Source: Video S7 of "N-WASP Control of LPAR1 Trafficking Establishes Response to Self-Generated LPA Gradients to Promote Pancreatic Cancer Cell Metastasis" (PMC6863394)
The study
The authors use mouse pancreatic ductal adenocarcinoma cells with or without the actin-nucleation-promoting protein N-WASP, and test what N-WASP does in cell migration, signalling and mechanics, including responses to serum and to the serum lipid lysophosphatidic acid (LPA).

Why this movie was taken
It measures traction force. Cells sit on fibronectin-coated elastic PDMS micropillars (500 nm wide, 1 µm centre to centre), seen as a grid of dots; a bent pillar reports force. Cyan arrows presumably show pillar displacement from rest. Left: 15G, N-WASP-deleted cells expressing GFP. Right: 15N, the same line rescued with GFP-N-WASP. Top: with serum. Bottom: with KI16425, an LPAR1/3 antagonist (per the figure legend, serum is also present). Cells were serum-starved beforehand. Black areas are empty padding; the lower panels are black in the last frame. The methods give images every 2 min for 2 h; no clock is visible. Scale bar length not stated.

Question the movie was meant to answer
How do cells with and without N-WASP pull on the pillars in serum, and does blocking LPA receptors make any difference?

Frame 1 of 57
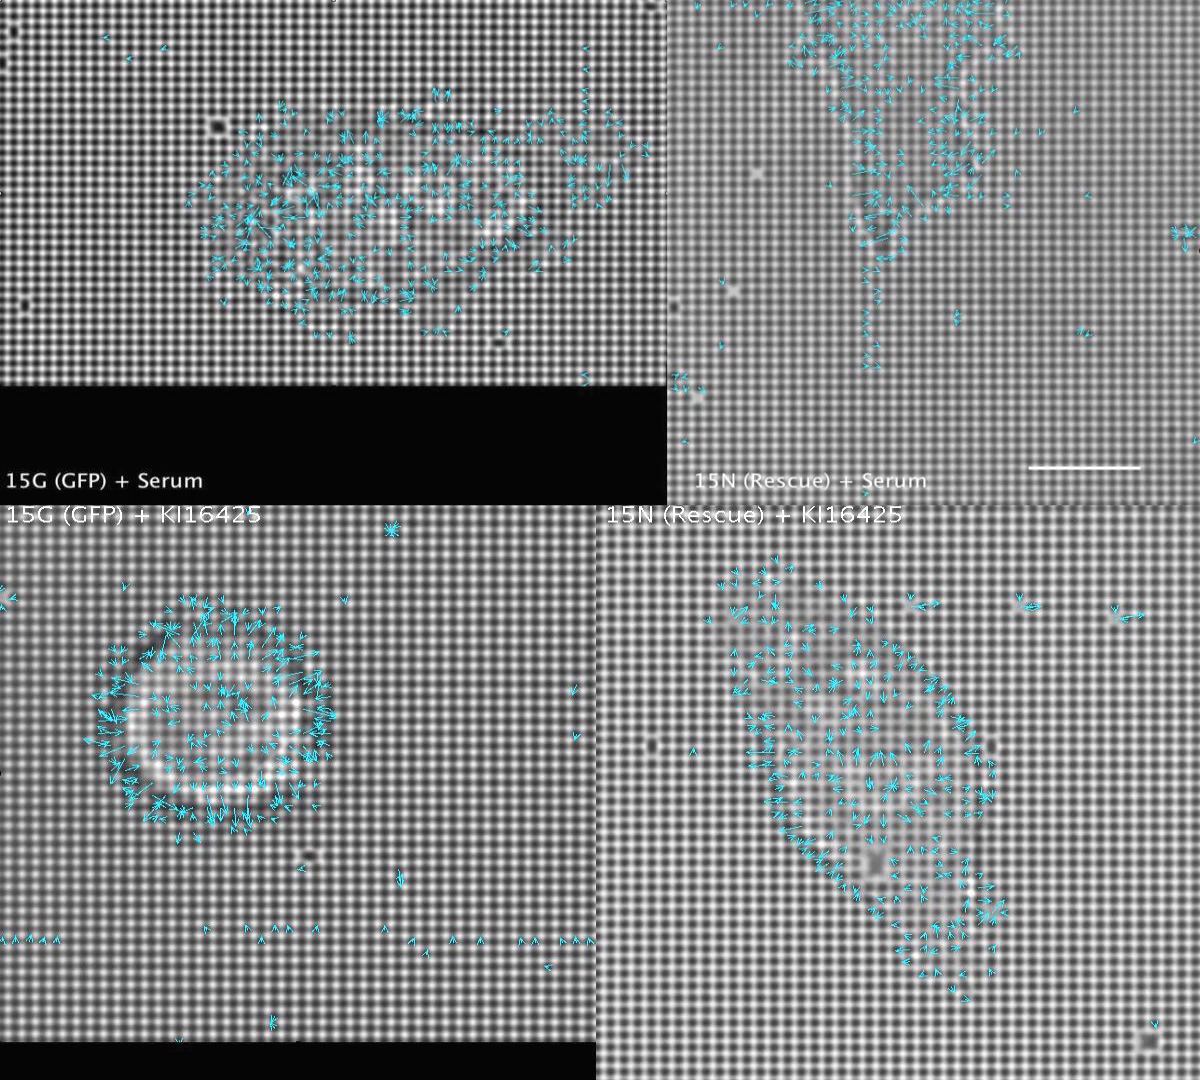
Each cell grips the fibronectin-coated pillars through integrin adhesions, and actomyosin pulling on those adhesions bends the pillars, usually inward from the cell edge once cells are well attached; during early spreading, neighbouring pillars can instead be pulled toward each other (PMC8253861). N-WASP, normally activated by Cdc42 and PIP2, drives Arp2/3 to build branched actin, which can support protrusions, adhesions and membrane trafficking. Serum LPA acts through G-protein-coupled receptors that, in many cells, raise RhoA–ROCK–myosin contractility. The experiment asks whether N-WASP is needed to turn this serum signal into traction, with KI16425 removing the LPAR1/3 part.

All four cells are already attached and deforming their substrate, since arrows cluster beneath them and are sparse elsewhere. The N-WASP-deleted cell in serum is broadly spread, with short, variously directed deflections under its whole body. The rescued cell in serum, only partly in view, has a tapered process where some of the longer deflections gather; the thin line of arrows beyond could be a tail or a tracking error. With KI16425, the deleted cell is rounder, with its longest deflections around its rim. They point both inward and outward, so they may be local pulls between neighbouring pillars, and its steep bright edge may also distort pillar images. The rescued cell is elongated and mostly shows short deflections. With one cell per condition and no pre-serum frame, these shapes cannot yet be attributed to genotype or drug.

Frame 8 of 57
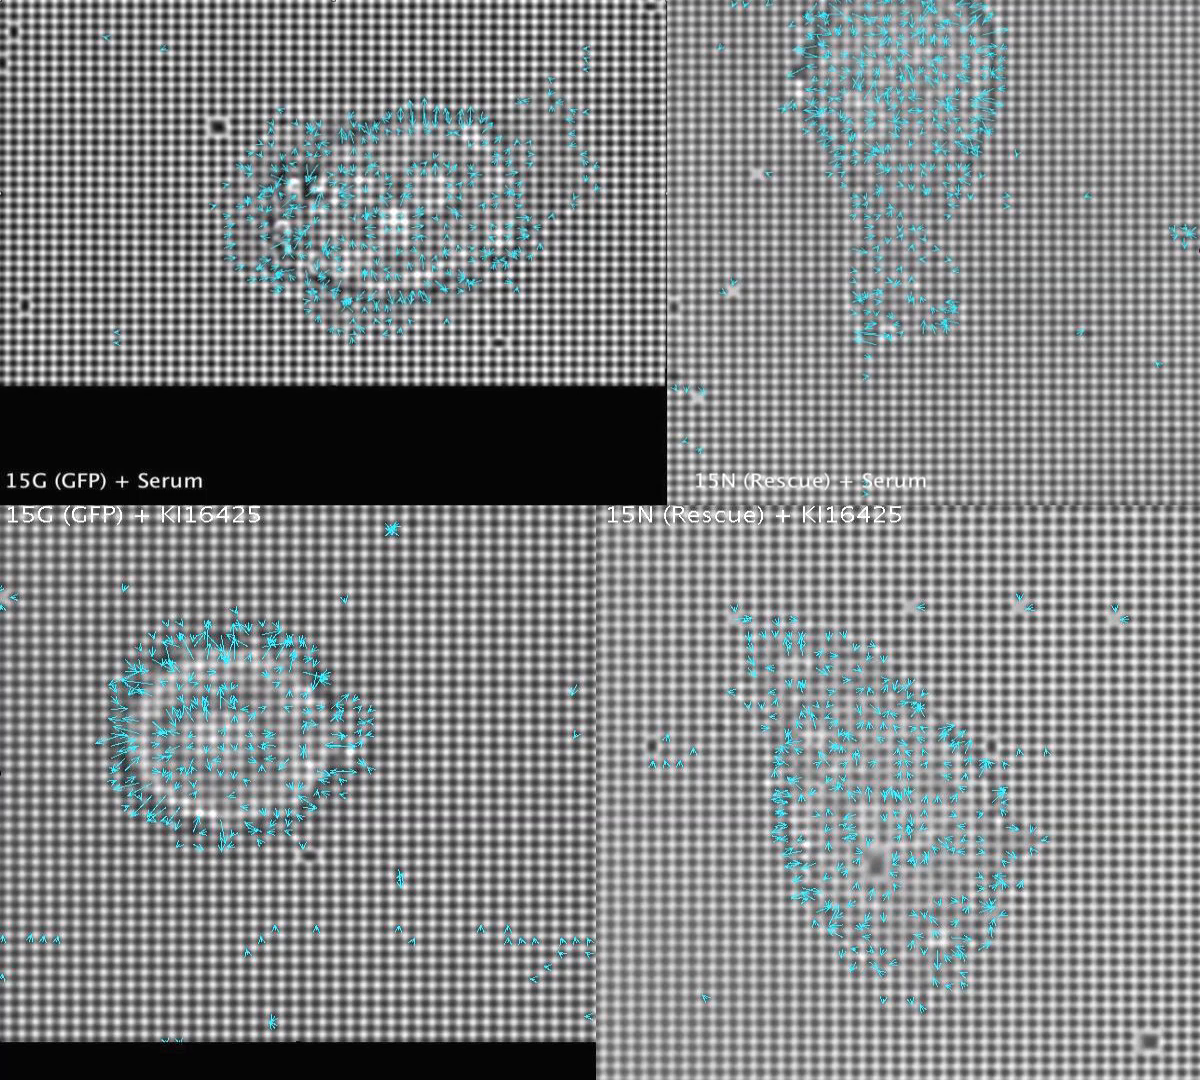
Over roughly 14 minutes, the rescued cell in serum both reshapes and tightens its grip, while the other three cells mainly redistribute theirs. Its flanks draw in, its visible body rounds, and the tapered process lengthens by about 7 µm and widens into a foot with deflected pillars at its end. Long deflections become clearly denser under the visible cell, as expected if serum is raising myosin contractility, although more of the thick body is also now in view. New adhesions probably form in the foot while older flank contacts release; whether N-WASP-driven actin builds the foot is not shown. The thin line of arrows beyond it keeps to one straight pillar column, which looks more like a tracking error than a cell extension.

The deleted cell in serum also moves its edge, but mainly by retracting at both ends, and aligned deflections now line its compact body. With KI16425, the deleted cell stays round and keeps loading its rim despite a small, fluctuating side protrusion, so, if the block is effective, LPAR1/3 signalling is not essential for that traction. The rescued cell narrows at one end and broadens at the other, so it still remodels under the antagonist.

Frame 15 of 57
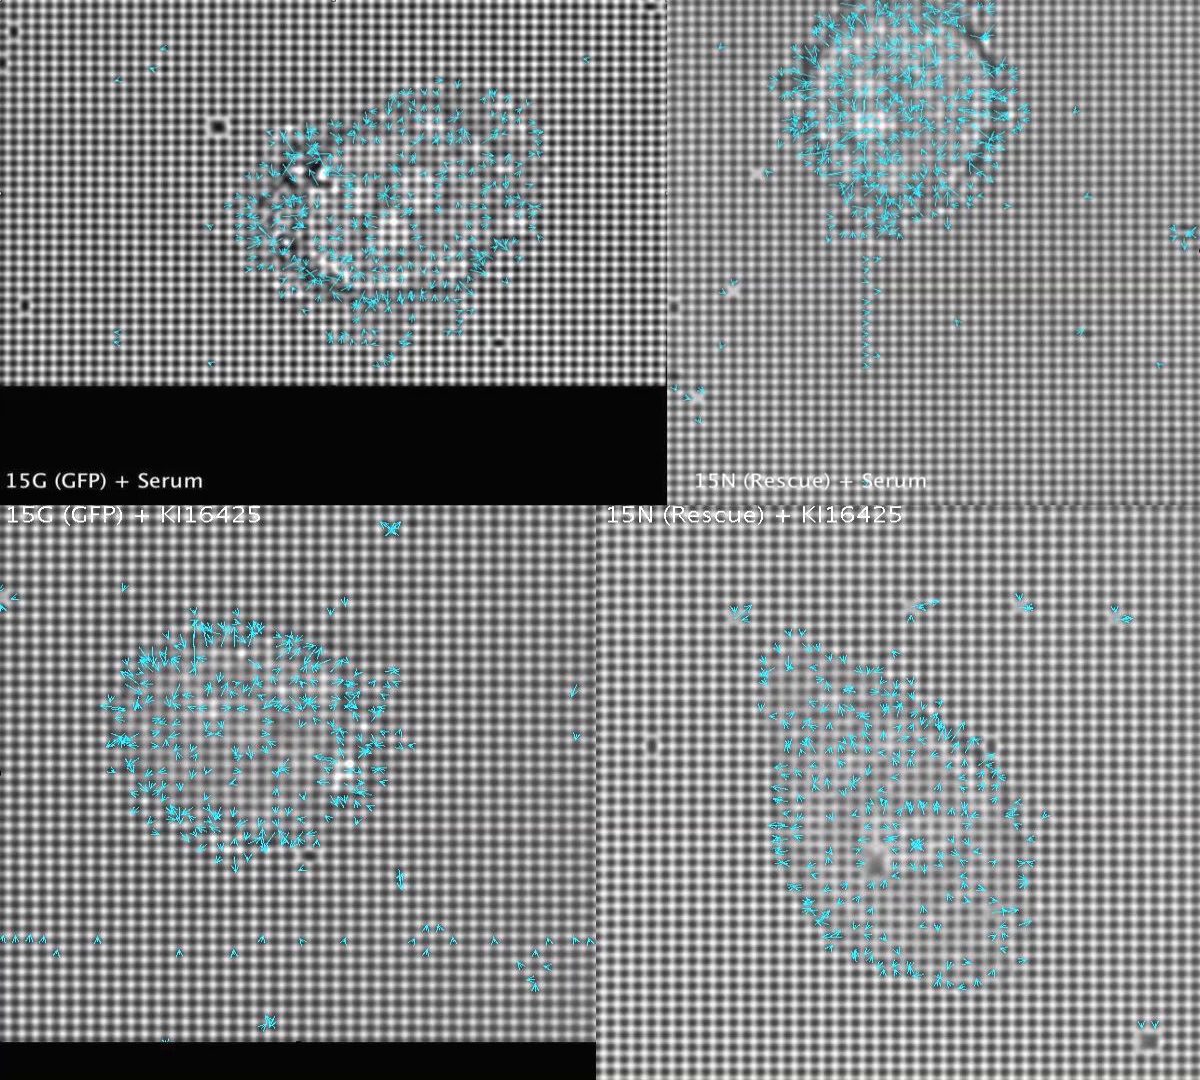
The rescued cell in serum gives up its foot and pulls into a compact, nearly round body. The foot persists while the body tapers toward it, then its tip withdraws about 8 µm within about four minutes, with further shortening afterwards. Long deflections now crowd the cell's rim and underside more densely than at any earlier time, consistent with actomyosin contraction outcompeting the foot's adhesions, though adhesion release alone could also have let it recoil.

The N-WASP-deleted cell in serum also withdraws a thin side lobe and puts out small protrusions along another flank, so edge turnover does not require N-WASP. With KI16425, the deleted cell first keeps its strong rim loading, then spreads to a footprint roughly 15% larger as its thick edge flattens and its long rim deflections become somewhat fewer. The ring of deflections survives after the bright edge has faded, so optical distortion at a steep edge is unlikely to be its only cause. Its traction therefore varies without a new treatment. The rescued cell under antagonist changes little, keeping mostly short deflections along its margins.

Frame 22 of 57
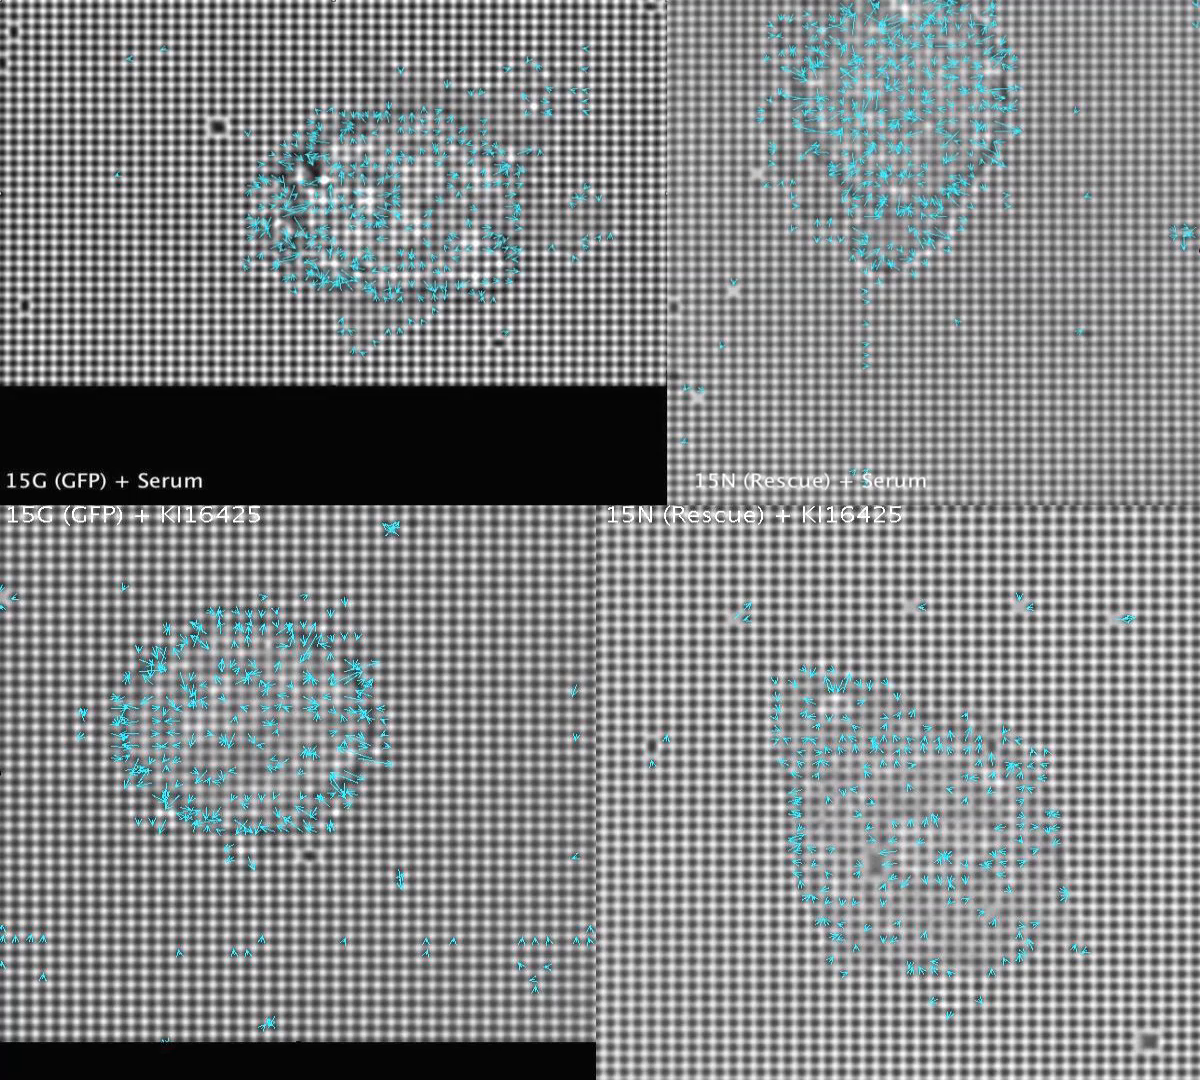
The rescued cell in serum switches from contraction back to spreading while loosening, but not losing, its grip. It stays compact for the first few minutes, when long deflections are at their densest, then its thick edge flattens and the body draws out into a teardrop toward the site of the withdrawn foot. Long deflections thin by about a third as it spreads but still fill its underside, so it probably builds new adhesions there while myosin keeps pulling. This makes the earlier rounding look like one phase of a protrusion–retraction cycle.

The N-WASP-deleted cell in serum keeps its compact, loaded body but repeatedly puts out thin, faint sheets on several sides, marked by short deflections at their edges. Other Arp2/3 activators, such as WAVE, could drive these.

Under KI16425, the deleted cell keeps its rim loading, with some long deflections returning, so the earlier shortening was temporary. The rescued cell shortens its narrow end and pushes its opposite flank outward, with mostly short deflections that become sparser. The contrast with its serum counterpart fits weaker LPA-driven contraction, but these are single cells.

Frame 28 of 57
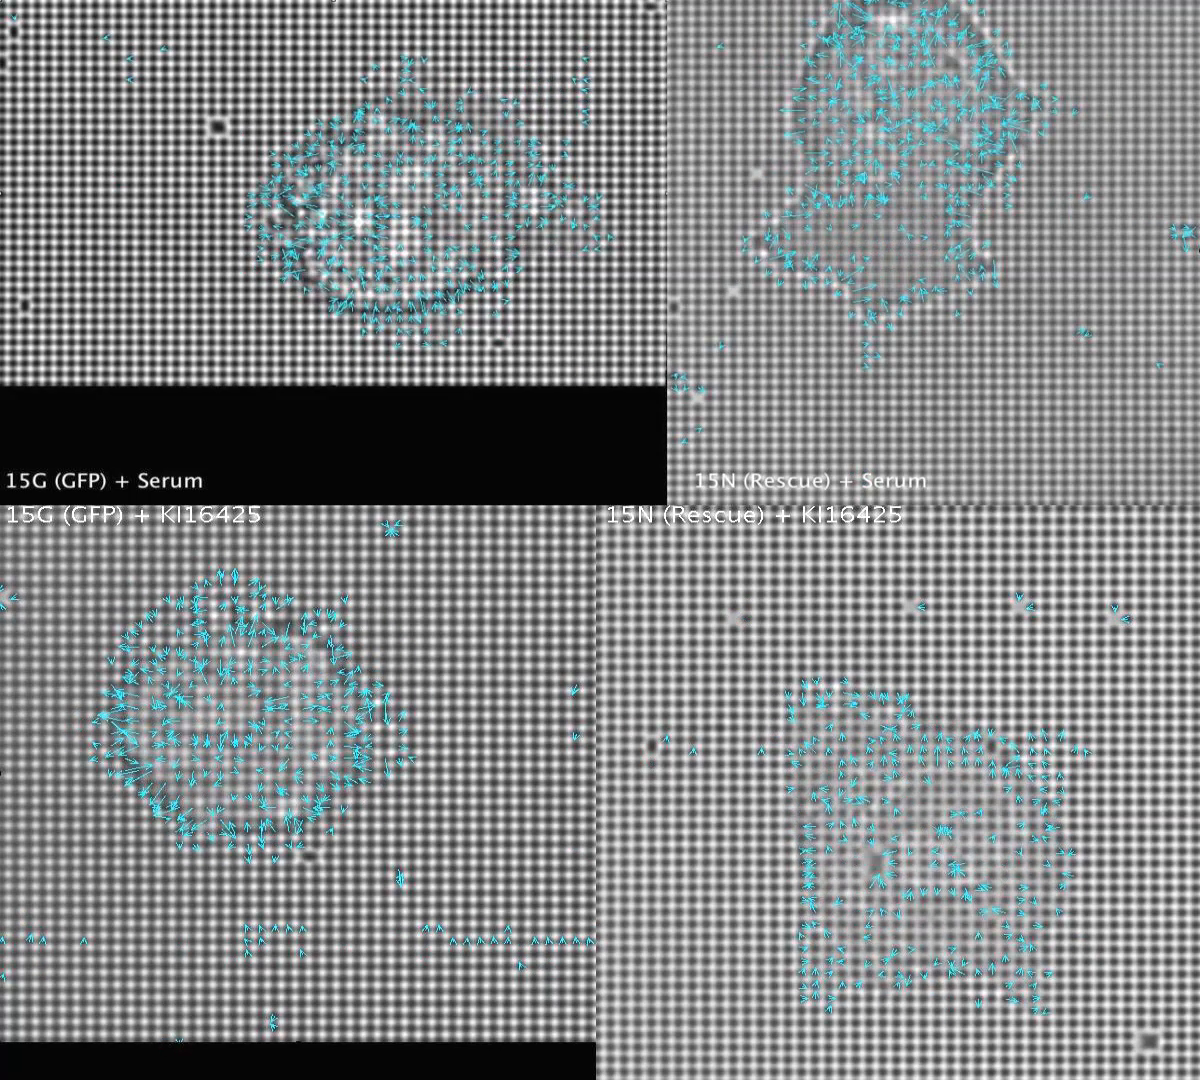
The rescued cell in serum rebuilds a foot where it had withdrawn one, supporting the idea of a protrusion–retraction cycle. It first narrows, then within about four minutes fans out a thin, angular sheet while the body behind it stays rounded. Long deflections remain beneath the body, whereas those in the foot mostly line its edges and corners. Such corners joined by inward-curving edges are typical of adhesions anchoring a tensed margin, so the sheet probably spreads ahead of strong myosin pulling.

The N-WASP-deleted cell in serum withdraws one thin sheet and extends a short lobe on another side, around a body that stays loaded.

Under KI16425, the deleted cell adds small lobes outside its still strongly deflected rim, so protrusion and high traction coexist without N-WASP or, if the block is effective, LPAR1/3 signalling. The rescued cell becomes squarer, pushing out two corners with mostly short deflections; the antagonist has not stopped its protrusion. Straight arrow rows along its flank may partly be tracking error.

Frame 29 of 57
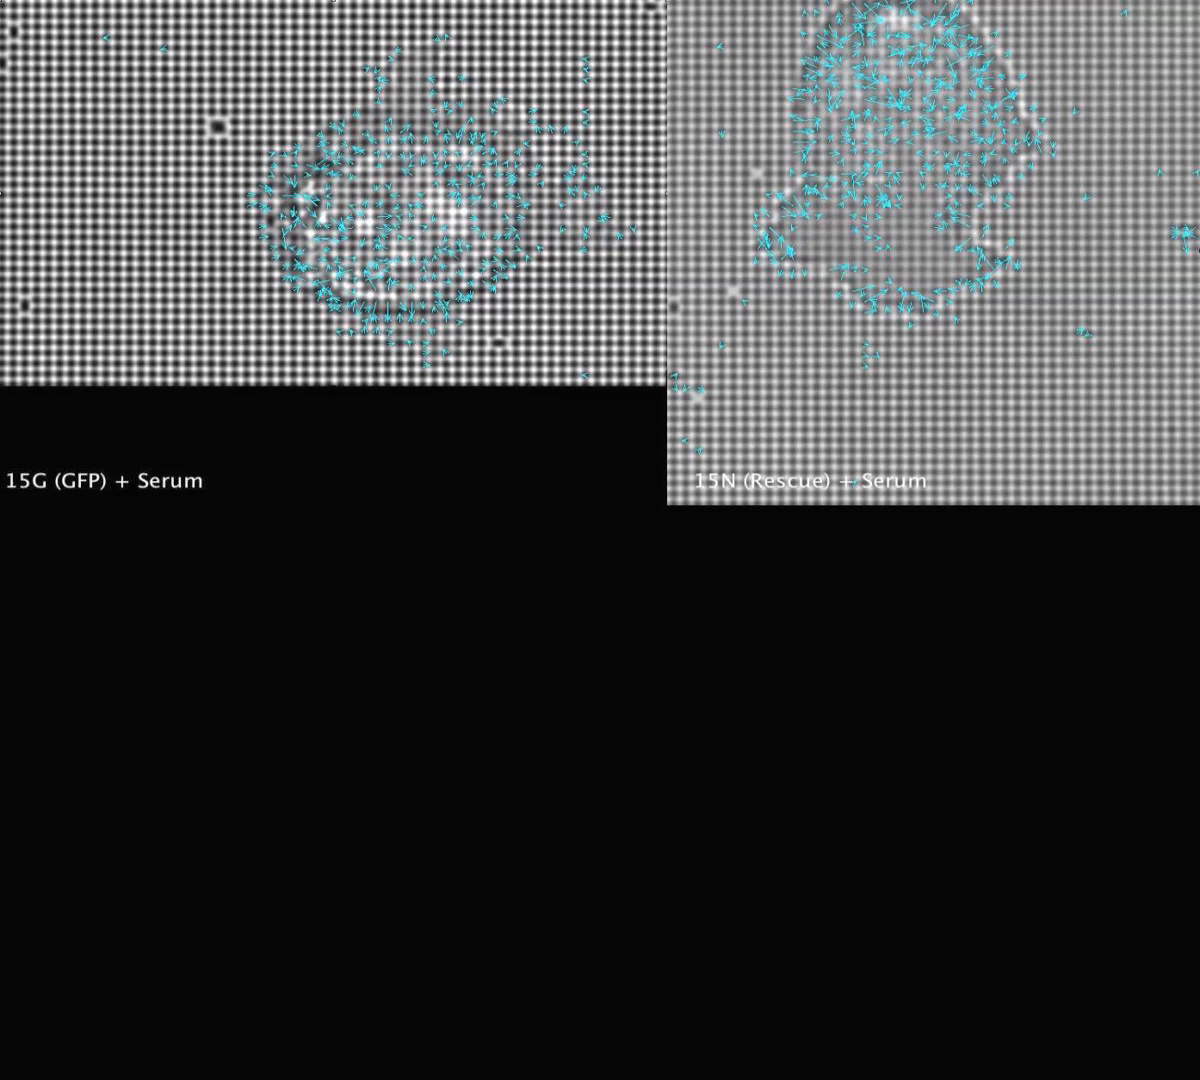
The rescued cell in serum keeps its new foot and reshapes it within about two minutes. The waist between body and foot fills in on one flank, one corner shifts outward, the opposite one draws slightly inward, and the front rounds off between them. Deflected pillars still line this margin while the foot's centre carries few, as expected if actin assembly advances the membrane between adhesions at the edge. Deflections remain dense beneath the body, so the cell spreads without an obvious loss of traction. Whether N-WASP drives the foot remains untested here.

The N-WASP-deleted cell in serum holds its loaded, compact body; the small changes in its thin sheets are no more than its usual edge turnover.

Both KI16425 panels go black because their footage ends, not because the cells detach or relax. The drug comparison therefore covers only the first hour or so at the stated interval, and later behaviour under the antagonist is unknown.

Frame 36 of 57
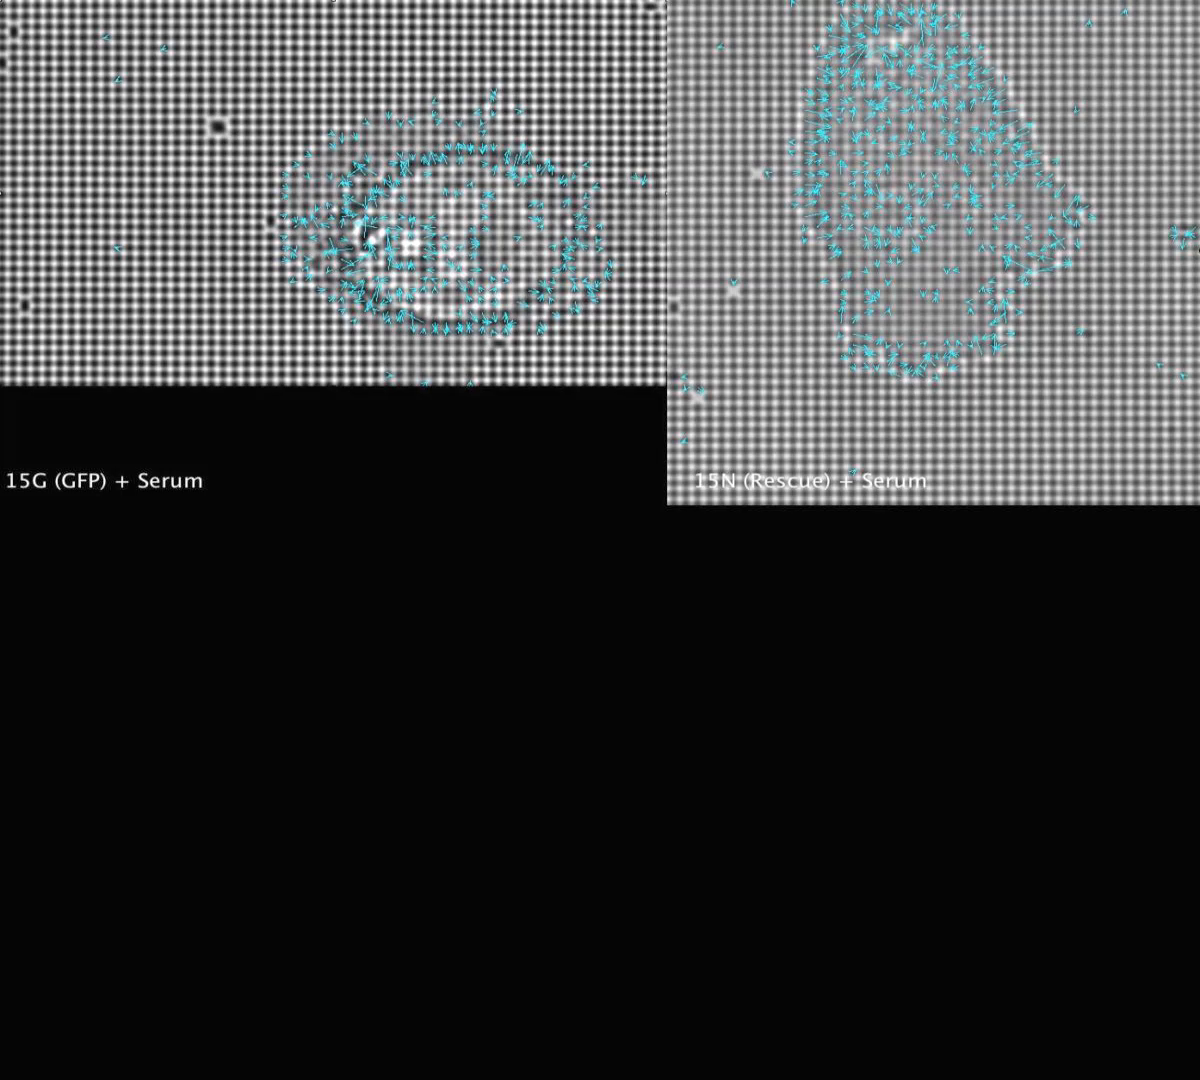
The rescued cell in serum turns its broad foot into a narrower, longer one while opening a second protrusion. Within about four minutes the side corner nearest the N-WASP-deleted cell is gone and the flank there smooths, and the lobe already budding from the opposite flank grows prominent. The front then advances several pillar rows, and a small corner briefly returns on the first side before it too is lost. Adhesions at the lost corners probably released as actin assembly extended the front and lobe. Longer deflections thin out beneath the body as its thick edge flattens, so by now the cell seems to be spreading with weaker local pulling, though arrows alone do not give total force.

The N-WASP-deleted cell in serum shifts its thick body and trailing edge by about 2–3 µm, after sending a thin sheet ahead to the edge of the view. The sheet carries deflections along its two sides and few inside, much as the rescued cell's foot does. Neither body displacement nor a leading sheet therefore requires N-WASP. By the end, its deflections line the body's rim in aligned rows, with fewer beneath the centre, suggesting a contractile peripheral actin network. The deleted cell under KI16425 showed a similar pattern, so rim loading is not specific to the antagonist.

